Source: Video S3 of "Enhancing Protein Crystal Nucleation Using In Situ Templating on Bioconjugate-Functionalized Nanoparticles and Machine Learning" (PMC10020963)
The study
The authors test how gold nanoparticles (5 nm), bare or carrying bioconjugates that bind specific amino acids (maleimide, or NHS, which reacts with primary amines of lysine or the N-terminus), affect protein crystallization. No living cells are filmed.

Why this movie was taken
It is the NHS-nanoparticle condition of the droplet experiments; a separate movie shows the control. Protein and precipitant/nanoparticle streams were mixed on a microfluidic chip and split into near-identical aqueous droplets in fluorinated oil, then drawn as a single layer into a sealed flat glass capillary (200 µm thick, 2 mm wide). The protein is probably hen egg white lysozyme (20 mg/mL, 60 mg/mL NaCl, pH 4.5), but the caption does not say; insulin was also studied. There is no fluorescent marker: imaging is between crossed polarizers, so protein crystals look bright. Debris on the capillary can also be visible. Single panel. Images were taken once per minute; the movie's frame interval, clock and scale bar are not given.

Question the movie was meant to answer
Do crystals form in the droplets with NHS-functionalized nanoparticles, and if so when and in what fraction of droplets?

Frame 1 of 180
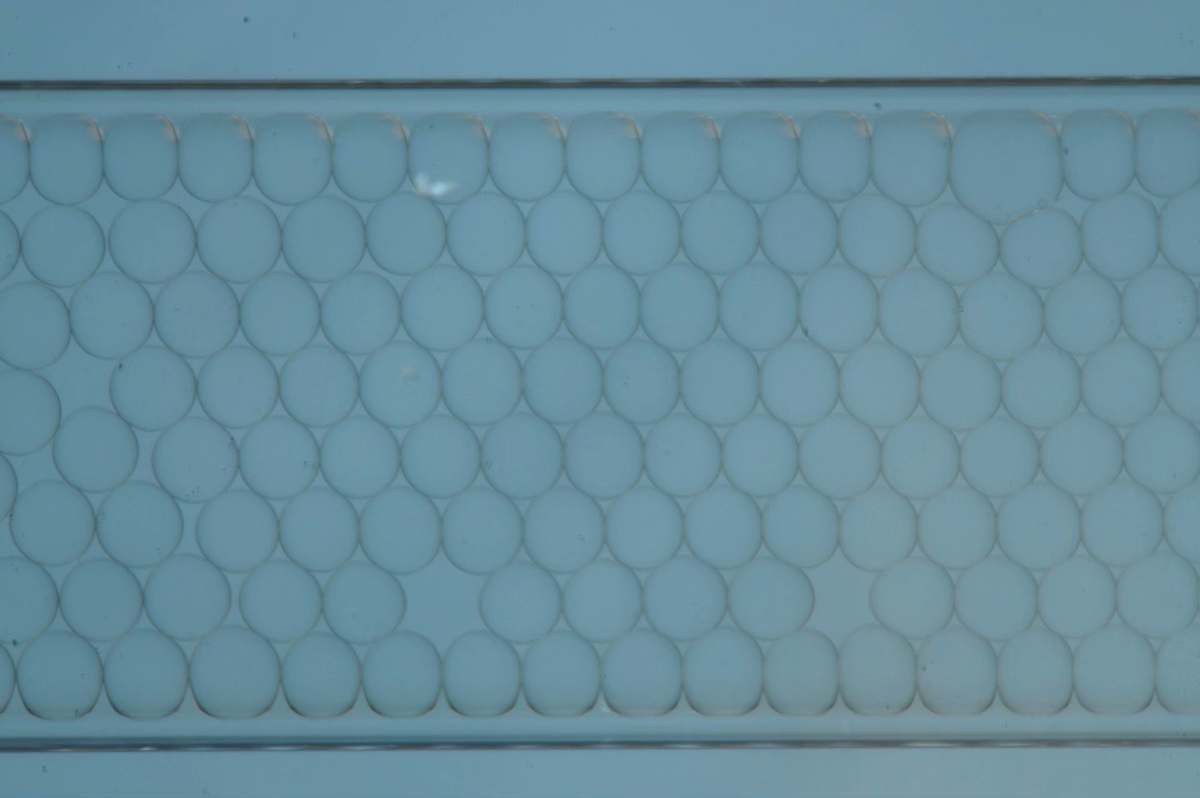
Each aqueous droplet is a separate crystallization trial: protein, salt and 5 nm gold particles carrying NHS, sealed off from its neighbours by fluorinated oil. If the protein is lysozyme, as seems likely, its molecules carry a strong positive charge at pH 4.5, and chloride screens their repulsion enough to leave the solution supersaturated. Molecules then meet and part constantly, but a crystal grows only once a cluster happens to pass a critical size. NHS on the gold could bond to lysine side chains or the N-terminus, gathering protein at the particle surface and perhaps lowering that barrier. Most amines are protonated at this pH, however, so coupling may be slow; lysozyme also adsorbs to gold without any linker (PMC8400155). With over a hundred droplets in view, the fraction that crystallizes over time reports how readily nuclei form.

At the start, the protein appears to be still dissolved in almost every droplet: the interiors are uniform, with no bright faceted bodies. A few hold a very faint dark-outlined mark, the clearest a pair in a fourth-row droplet; these could be specks on the glass or the first suspended solids. One irregular bright cluster lies at the edge of a droplet along the capillary wall, and a fainter fleck lies within another. Either could be debris or an early crystal; growth would favour a crystal. One oversized droplet has probably formed by fusion, so it holds more protein and has a greater chance of nucleating.

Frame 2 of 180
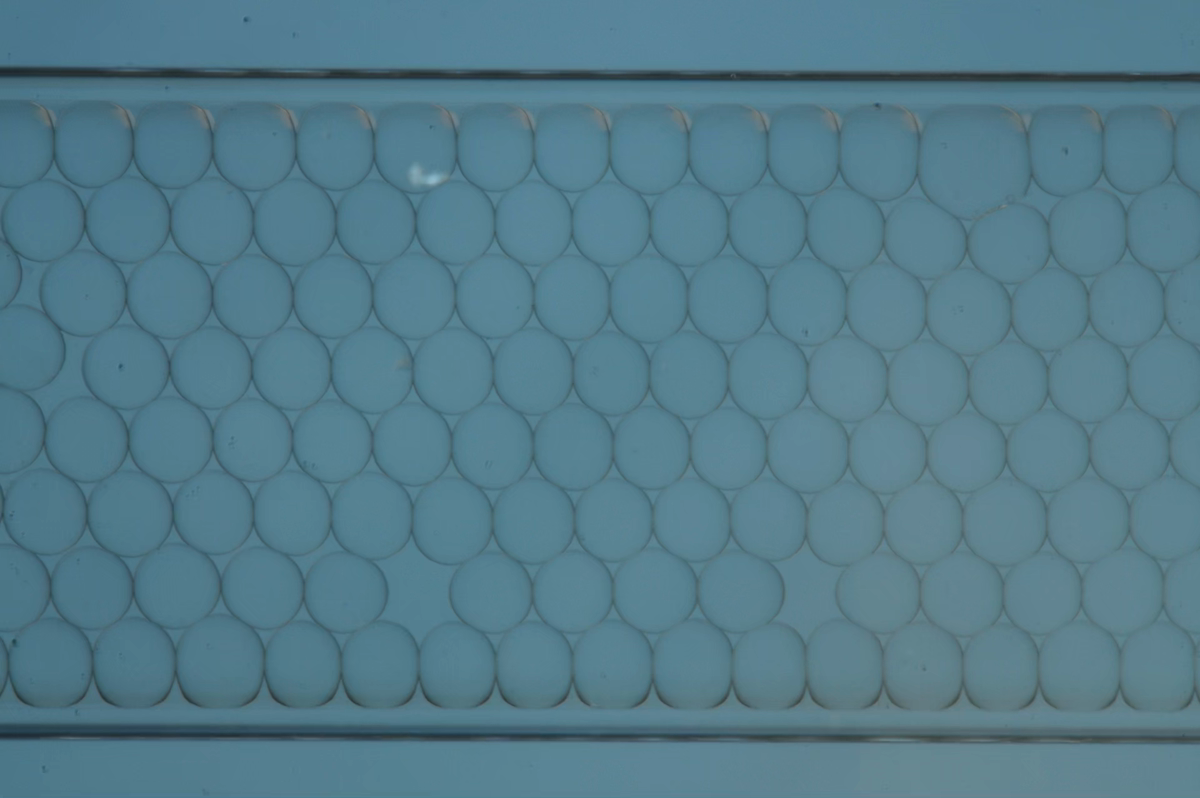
The protein still appears dissolved in almost all droplets, and none contains a bright birefringent body; even the oversized one stays clear. The exceptions are very faint. In single droplets of the fourth, fifth and sixth rows, a tiny dark-outlined body keeps its place inside its moving droplet, so it belongs to the contents and not to the glass. These could be the first crystals, too small or too badly oriented to shine between the polarizers, or suspended protein-gold aggregates.

The layer slides along the capillary by over a third of a droplet width, mostly keeping its neighbours, and droplets beside a vacancy shift to close it. They remain separate, with no clear fusion, so each is still an independent trial. Residual flow or pressure settling after loading probably drives this.

The movement also shows that the bright cluster and the fainter fleck are most likely debris on the glass. Both stay nearly fixed to the capillary while their droplets slide past, so the cluster goes from one side of its droplet toward the other and the fleck from the interior to an edge. A crystal suspended inside should travel with its droplet.

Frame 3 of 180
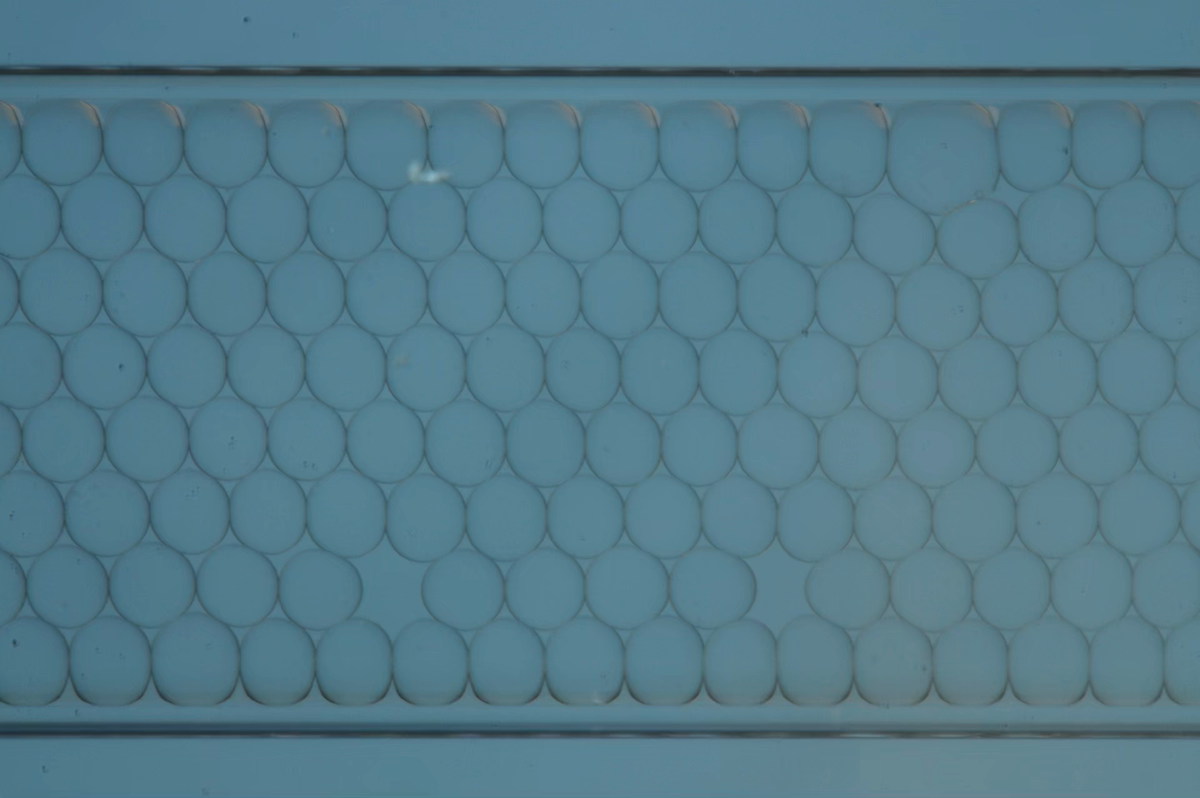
Nearly all trials remain in the lag before a visible crystal, with the protein apparently dissolved. The dim bodies in the fourth, fifth and sixth rows persist and again travel with their droplets, and a first faint bright speck is just detectable in a second-row droplet near the bright debris. None is faceted. They may be early crystals, or clusters of protein and gold that will never become crystals; only growth can tell.

The droplets are still settling. The layer slides the same way along the capillary by roughly a third of a droplet width, nearly as one raft. A droplet bordering an oil-filled vacancy drops into line and closes it, while the two vacancies near the opposite wall travel with the raft. Droplets touch without fusing, so surfactant is probably stabilizing their interfaces and each trial keeps its own protein.

The bright cluster, the fleck and several dark specks stay put as droplets pass, which strengthens the debris reading for those. A faint bright line where the oversized droplet meets a neighbour does move with them. It is probably edge refraction or material at the interface, and only growth would suggest a crystal.

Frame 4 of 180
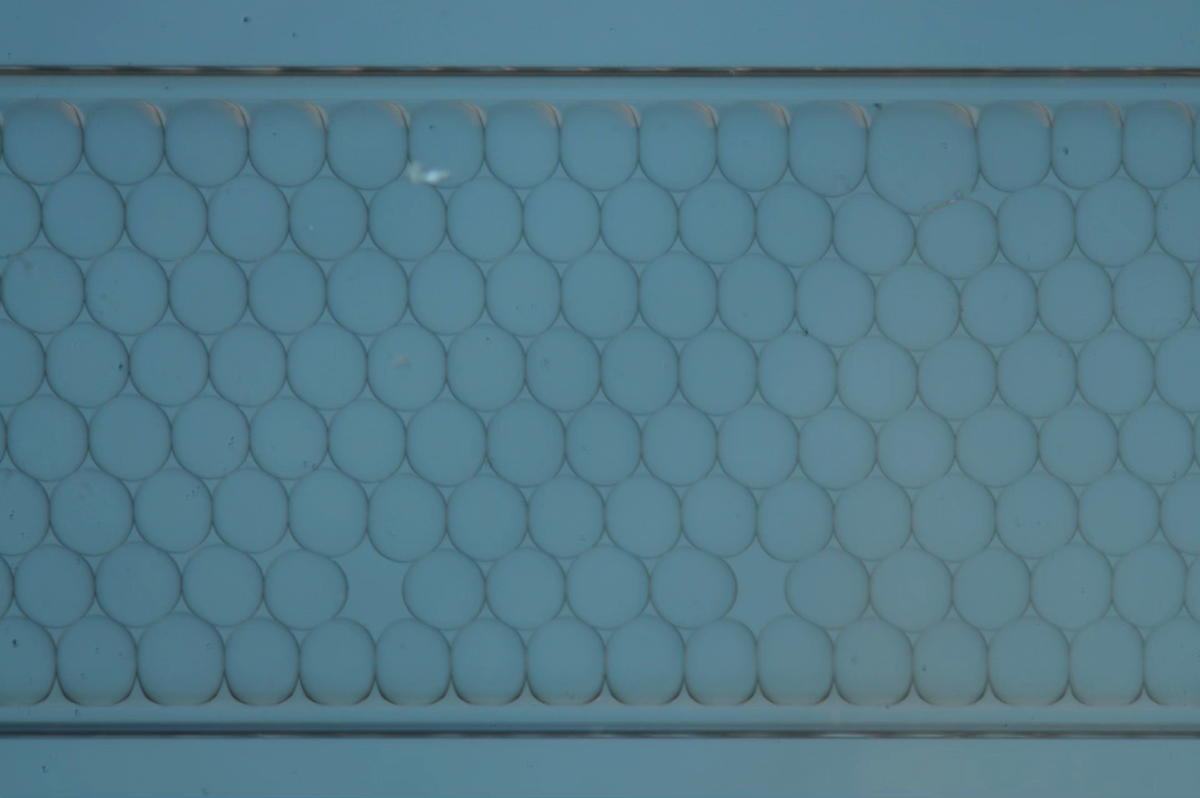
One droplet, in the second row from the wall near the bright debris cluster, now deserves watching. It contains a tiny bright speck that keeps nearly the same place inside the droplet as it slides, while debris on the glass stays behind. It could be an early birefringent crystal, but a suspended particle or light-scattering aggregate would look the same at this size. Only growth or facets would decide.

It is not alone. The dim outlined bodies in the fourth, fifth and sixth rows are still riding with their droplets, and similar faint ones are now discernible in two far-wall droplets. If these are crystals, they are too small or too near extinction to appear bright, so a bright speck is not the only sign of a nucleus. Elsewhere the protein still appears dissolved, so most trials remain in the lag.

The raft slides by about a quarter of a droplet width, somewhat less than before, so the loading flow is probably relaxing. Both oil-filled vacancies travel with it, and no droplets fuse. The line beside the oversized droplet also moves along without growing, which favours an interface effect over a crystal.

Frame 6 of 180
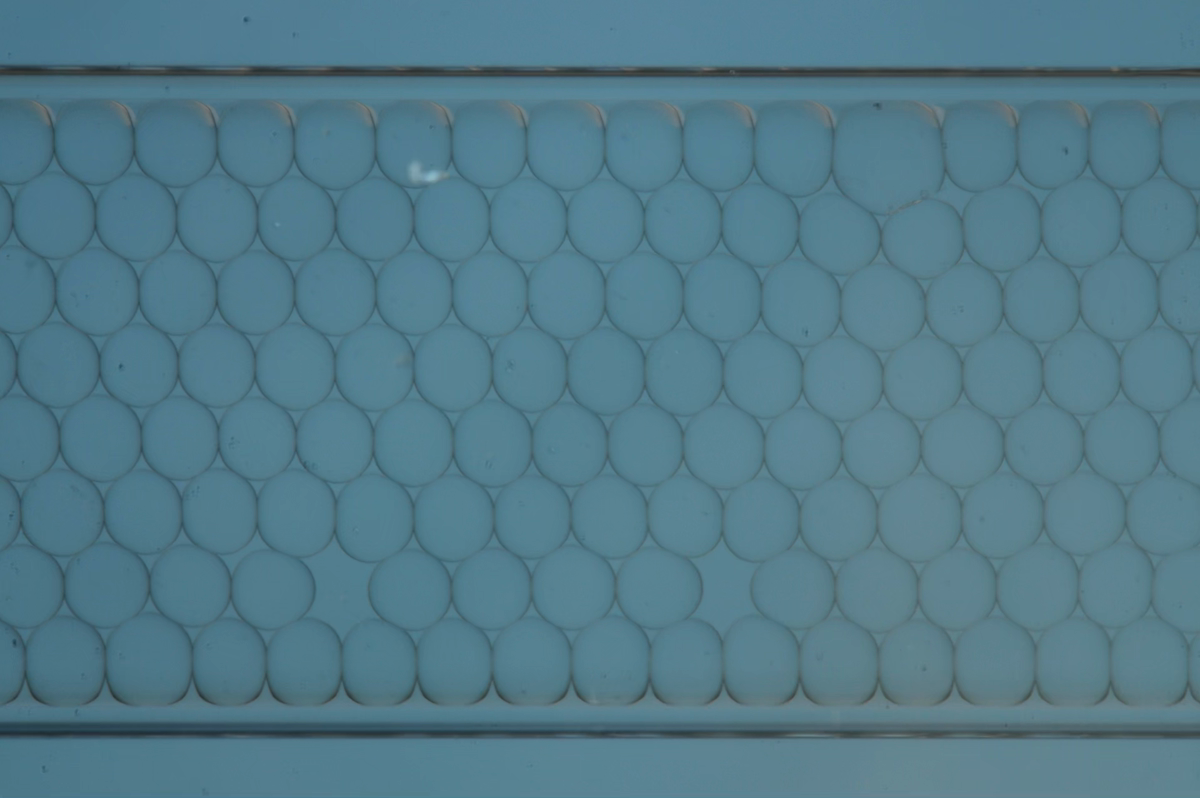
Solid bodies are becoming detectable in more droplets, most of them dim. The second-row droplet still holds its tiny bright speck, which has again travelled with the droplet, so it belongs to the contents and not to the glass. It shows no facets and little gain in size. The outlined body in the fourth row is darker and sharper than at frame 4, and faint new ones can be made out in third-, fifth- and sixth-row droplets, in roughly a tenth of the trials altogether. Their gradual sharpening favours slow growth of early crystals; aggregates gathering or settling into focus could look similar. In most droplets the protein probably remains dissolved and supersaturated.

The raft slides a little over a fifth of a droplet width per frame, slightly less in the second step, consistent with loading flow dying away. Neighbours and both vacancies are preserved, with no fusion.

The line beside the oversized droplet also moves along and now looks more distinct and granular. Edge refraction is still possible, but this makes material gathered at the interface, perhaps protein or particles, more likely.

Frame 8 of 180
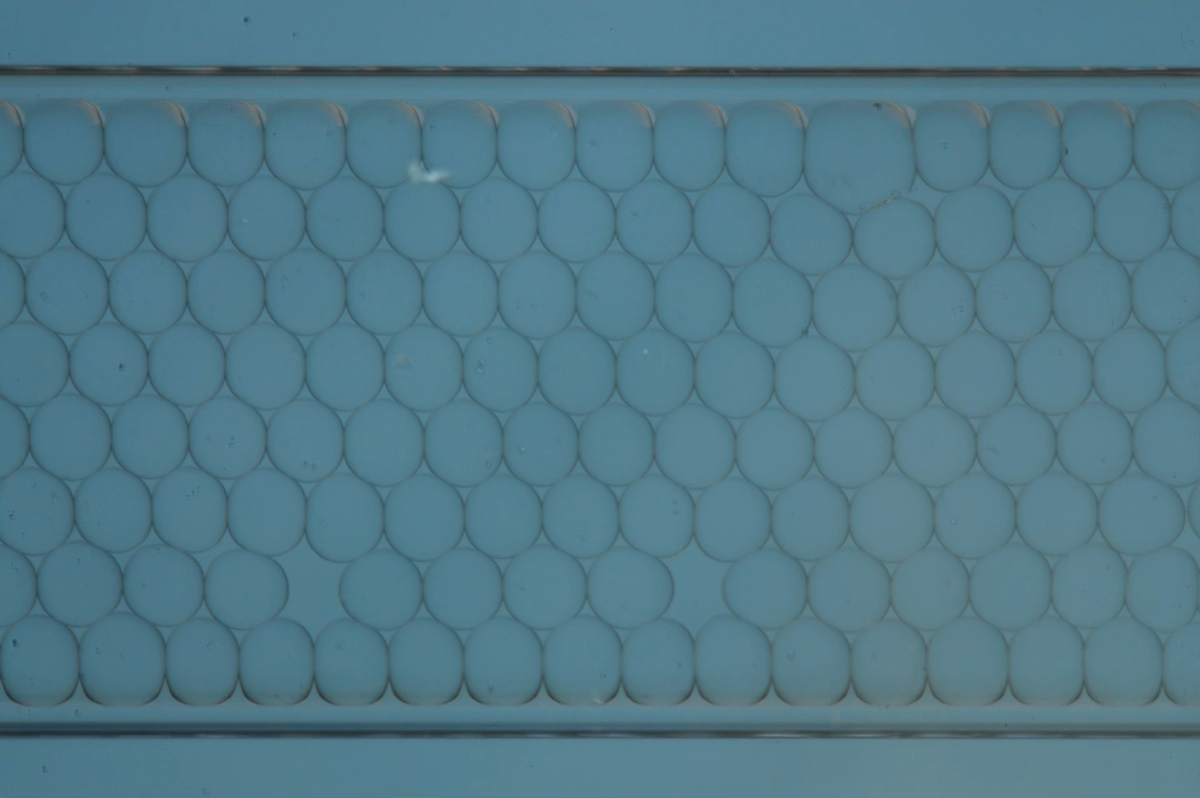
Another droplet is leaving the lag phase. In the fourth row, about midway along the raft, a pinpoint bright speck is just detectable at frame 6 and brightens steadily through frame 8. It keeps roughly its place inside the moving droplet, so it is part of the contents and not debris on the glass. A nucleus that formed earlier and is now growing past the detection limit would do this; a particle rotating or drifting into focus would less readily rise so smoothly.

The second-row speck also travels with its droplet but has not clearly enlarged or brightened. Meanwhile dim bodies are accumulating: including outlined or dark specks that ride with their droplets, something like a sixth of the trials now hold a body, some of them irregular or elongated. Elsewhere the protein still appears dissolved.

The raft now slides slightly under a fifth of a droplet width per frame, so the residual flow is still easing. The material at the oversized droplet's interface moves along without clear growth, and no droplets fuse.

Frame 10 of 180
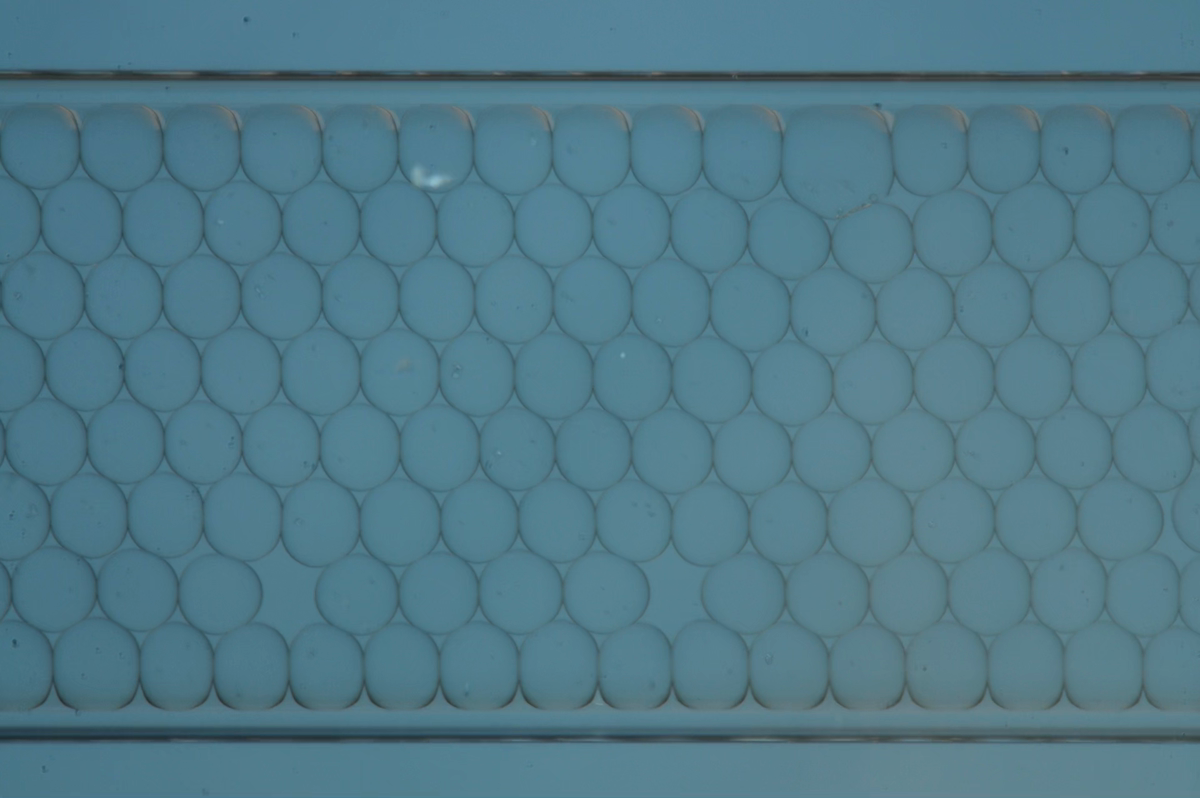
The bright body midway along the fourth row is growing. It has brightened and spread in every frame since it appeared while keeping nearly the same place inside the sliding droplet, so an early crystal taking up supersaturated protein is now the best reading, although it is still unfaceted. Background brightness varies between frames, but the body gains relative to its own droplet.

The second-row speck keeps its place with little growth. The dim bodies in other rows go on sharpening: the fourth-row one that was faint at the start now has dark and bright parts, and a speck in the wall row near the debris begins to shine. Counting dim bodies, about a quarter of the trials now contain something that moves with the droplet. Some may yet be protein-gold aggregates.

The raft now slides about a sixth of a droplet width per frame, a further slight easing, with no fusion. The material beside the oversized droplet travels along without much visible growth.

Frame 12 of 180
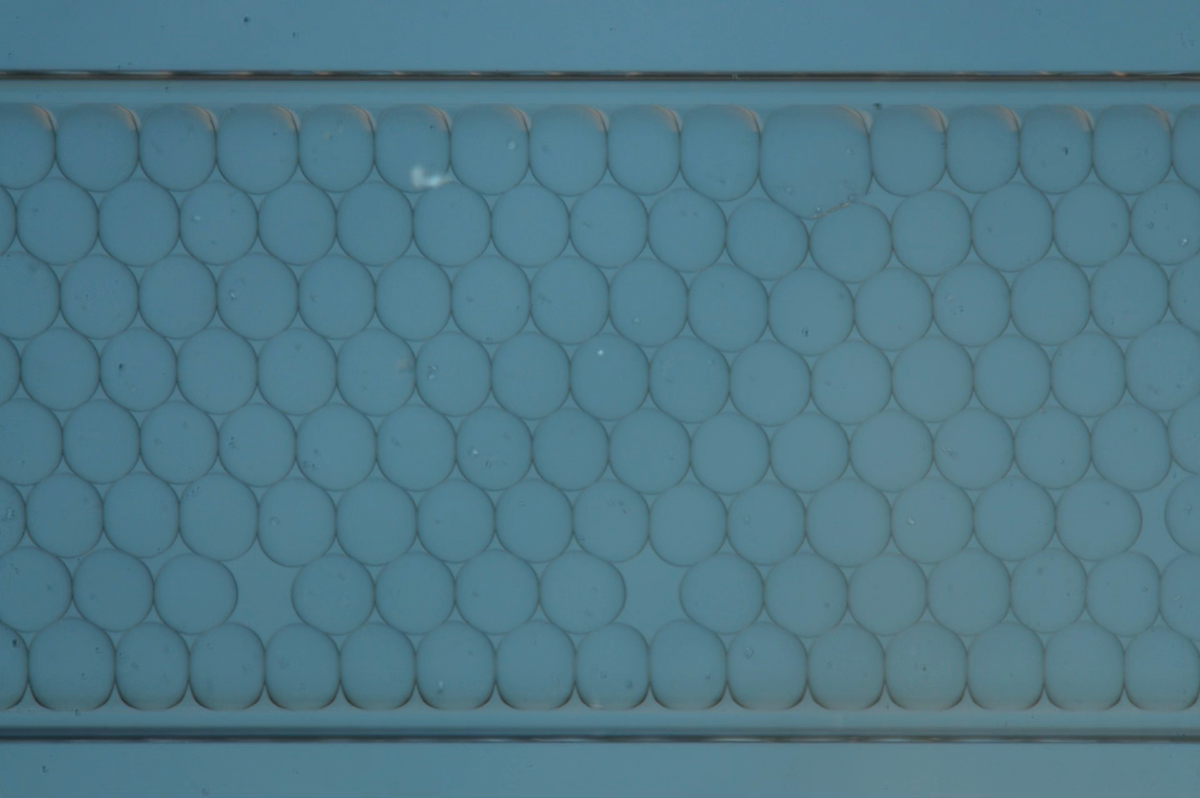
Nucleation is turning out to be widespread. A third or more of the droplets now contain a body that travels with them while debris stays on the glass. Several are tiny bright specks, including one in the wall row just beyond the bright debris cluster and others in the third, fourth and sixth rows; many more are dim and outlined. The fourth-row body midway along the raft is still gaining brightness and size.

If these are crystals, nuclei formed independently in separate droplets and supersaturated protein is now feeding them to detectable size. NHS-gold could be promoting this, but some dim or irregular ones may be suspended protein-gold aggregates. None is faceted.

The oversized droplet is joining in: a small bright point becomes visible in its interior at frames 11 and 12, with another faint body nearer its edge, and a bead brightens in the material at its interface. The larger volume of protein there would make nucleation more likely, though one droplet cannot show this. Most interiors elsewhere still look clear. The raft slides about a seventh of a droplet width per frame without fusion.

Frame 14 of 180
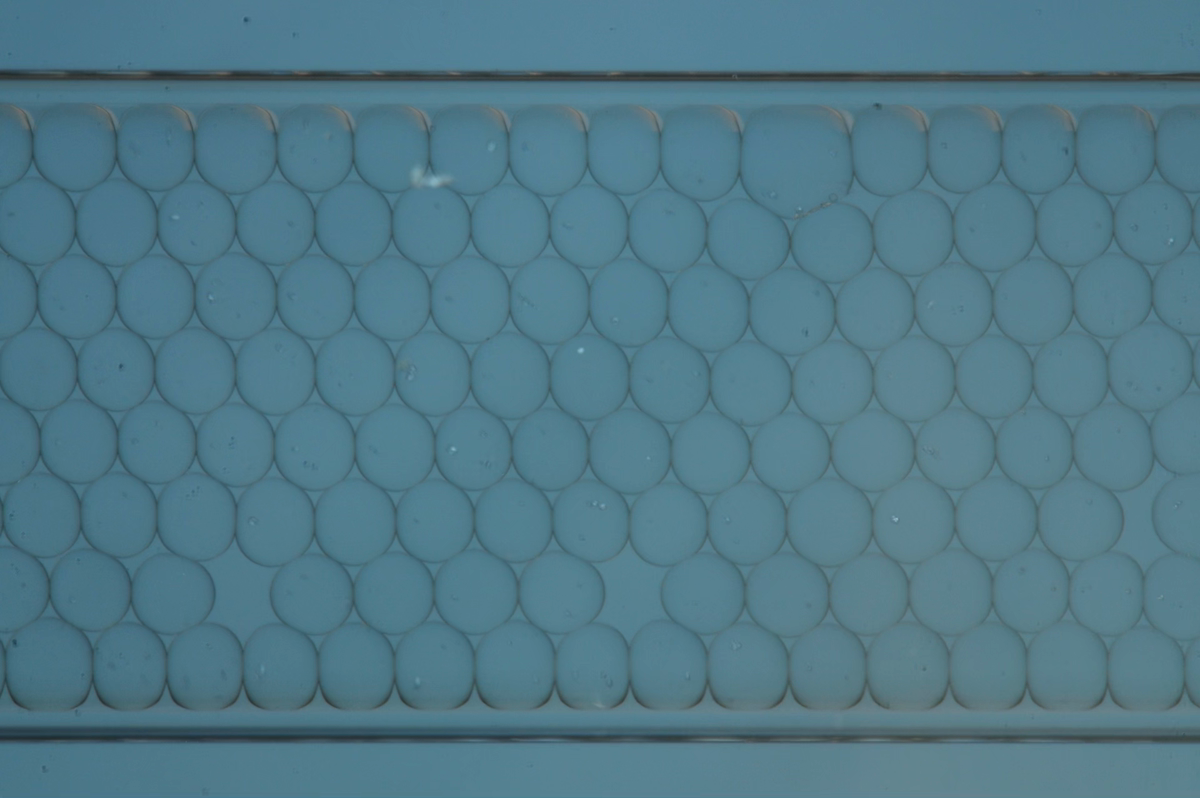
More of the suspended specks now behave like early protein crystals, although none is identifiable by its facets. In the fifth and sixth rows, several have become sharper and brighter since frame 12 while moving with their droplets. The fourth-row body keeps gaining, and the second-row speck, flat for ten frames, begins to brighten. If these are crystals, supersaturated protein is adding to nuclei formed earlier, enough to raise their birefringence. Some droplets hold more than one speck, suggesting several nucleation events per droplet, which NHS-gold might promote. Rotation or settling into focus could also brighten a particle, especially where the change is concentrated in a single frame: the bright point in the oversized droplet dims at frame 14.

Not every speck counts: several small marks toward the trailing edge of the third- to sixth-row view stay fixed as droplets slide past, so they are glass debris. Few trials hold a bright body, but with the dim outlined ones included, nearly half now contain something that travels with the droplet. The raft now slides about an eighth of a droplet width per frame, still easing, without fusion.

